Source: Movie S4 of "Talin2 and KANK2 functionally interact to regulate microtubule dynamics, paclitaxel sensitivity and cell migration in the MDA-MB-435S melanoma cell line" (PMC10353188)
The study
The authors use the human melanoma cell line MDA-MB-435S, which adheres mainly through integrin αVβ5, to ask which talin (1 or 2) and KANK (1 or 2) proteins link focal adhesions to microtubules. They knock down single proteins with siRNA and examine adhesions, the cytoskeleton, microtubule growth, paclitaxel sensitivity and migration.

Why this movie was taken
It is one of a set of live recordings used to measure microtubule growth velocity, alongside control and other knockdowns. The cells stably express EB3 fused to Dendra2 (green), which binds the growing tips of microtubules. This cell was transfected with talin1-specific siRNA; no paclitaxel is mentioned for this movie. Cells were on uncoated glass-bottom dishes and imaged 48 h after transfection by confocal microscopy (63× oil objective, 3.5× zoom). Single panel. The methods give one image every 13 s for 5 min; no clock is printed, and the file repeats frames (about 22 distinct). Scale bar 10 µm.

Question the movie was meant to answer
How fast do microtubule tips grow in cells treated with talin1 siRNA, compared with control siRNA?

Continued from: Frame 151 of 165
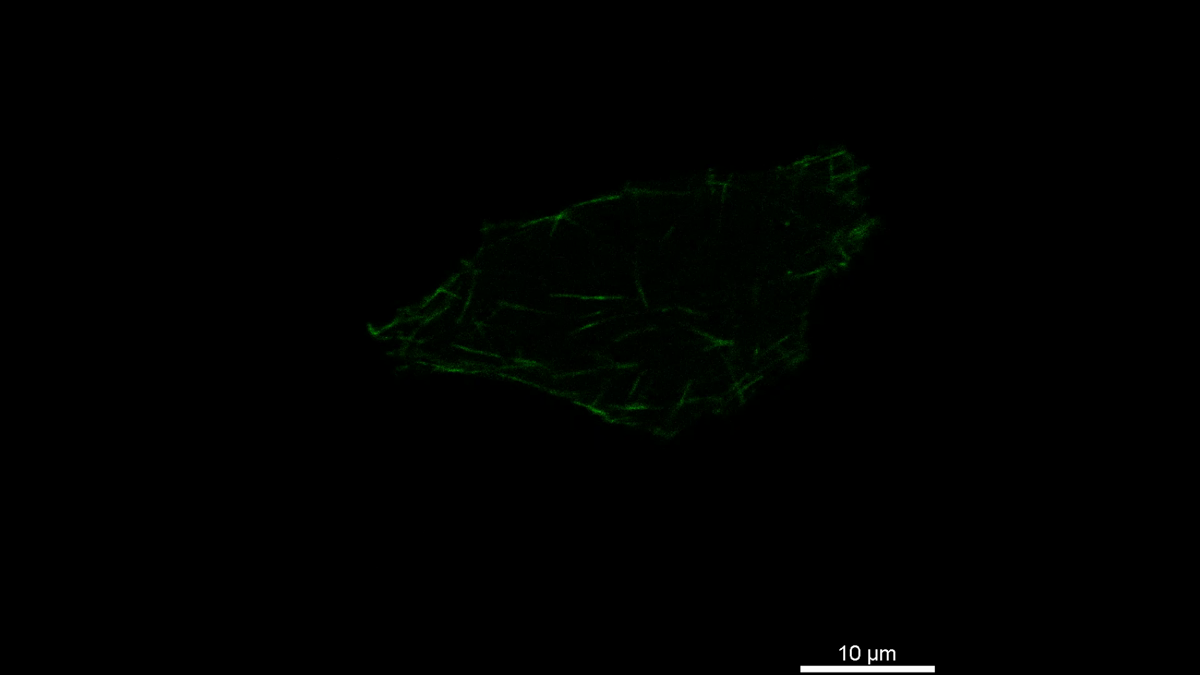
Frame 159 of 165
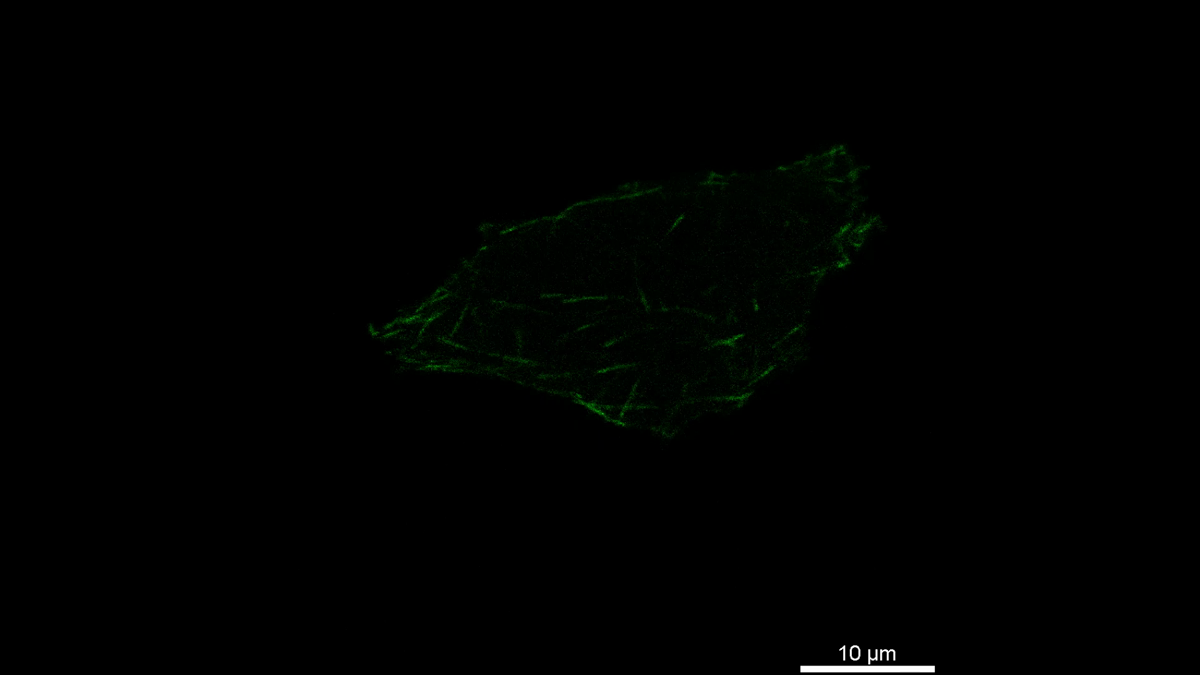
Microtubules on the long upper margin now grow along the cortex in opposite directions. One EB3-marked tip advances about 1.6 µm toward the tapered end, while another gains about 3 µm toward the spiky end, roughly 7 and 14 µm/min if this is one 13 s step. The second runs over a stretch where an older streak was fading, so its rate is less certain. The nearly continuous EB3 line here therefore probably contains microtubules of mixed polarity, so the cortex seems to guide growth without imposing one direction. EB3 also fades from the short approach path meeting this edge, as at earlier turns.

Near the tapered end, the microtubule crossing away from the margin advances another 1.1 µm or so while EB3 clears from its rear, supporting real growth there rather than a chance overlap. Interior tips heading for the tapered end add only about 0.7–1.1 µm, slower than in the previous steps, and the inward tip from beneath the upper margin has nearly stopped. One apparently single streak separates into two, so overlap can distort speed estimates. The outline holds; this spread within one cell still says nothing specific about talin1.

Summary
This spread melanoma cell kept rebuilding its microtubule array while its own shape hardly changed over about 4.5 min (stated 13 s interval). EB3-Dendra2 marked plus ends adding tubulin, often with several micrometres of still-labelled lattice behind them. Tips grew mainly outward from the start, as expected if a centrosome or Golgi seeds the array, though neither is labelled. Outward was only the prevailing direction: one microtubule grew obliquely inward from beneath the convex margin early on (about 40–105 s, frames 24–61), and two more grew inward late (frames 144–159). At the cortex, tips had different fates. Some held and then lost EB3 (about 65–90 s, frames 39–54), through stalling, shrinkage or loss of focus. Others ran along the edge from the first frames or bent onto it (about 2 min, frame 69; around 4 min, frames 151–159). The EB3 lining the long upper margin was not permanent: relative to the rest of the cell it roughly halved by frame 46, then was refilled by new edge-following growth on its tapered-end side by frame 61 and more widely after frame 136. EB3 signal dimmed by about 40% overall, probably by bleaching, but growth continued to the end.

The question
The movie answers this partly. It gives a rough growth speed for one talin1-siRNA cell. Tips followed by eye mostly advanced about 1.5–3 µm per step, roughly 7–14 µm/min, with slow tips at 4 µm/min or less and one uncertain track at 17. Following by eye favours fast, clear tips: taken across the interior, newly EB3-labelled end segments had a median of about 1.0–1.7 µm per step depending on the threshold (5–8 µm/min, somewhat underestimated). One control-siRNA cell measured the same way, assuming the same interval, gave 1.2–1.7 µm, so these two cells do not differ visibly. Frames 16, 24, 39, 54, 106 and 159 show growth best. The range is ordinary for growing microtubules. One cell per condition cannot show whether talin1 loss speeds, slows or leaves growth unchanged, knockdown is not visible, and adhesions are unlabelled. Many tracks from many cells of each condition are needed.

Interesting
1. EB3 persists over several micrometres, nearly 8 µm on one microtubule (frame 39), whereas EB3 comets in HT1080 cells average about 1.3 µm (PMC8606533). High expression may load older lattice, or the lattice may mature slowly. The control-siRNA cell also has streaks several micrometres long, so talin1 loss need not be the cause. Comparing low and high expressers, or endogenously tagged EB3, with faster imaging would test this; overexpression might itself alter dynamics.

2. Microtubules turn at the cortex and share one edge with mixed polarity (frames 69, 151, 159), and the edge population empties and refills. Actin bundles, membrane geometry or adhesion complexes could guide them. I am fairly confident of the turning and refilling, moderately of the mixed polarity, since streaks overlap there. Imaging EB3 with actin and paxillin or KANK, in control and talin1-depleted cells, would separate these.

3. Some tips slow before visibly reaching the edge (frames 129, 151), while others reach it without slowing (frame 106). The slow ones could be meeting unseen adhesions or organelles, tilting out of focus, or varying intrinsically. Confidence is low; fast volumetric or TIRF imaging with labelled adhesions would test it.

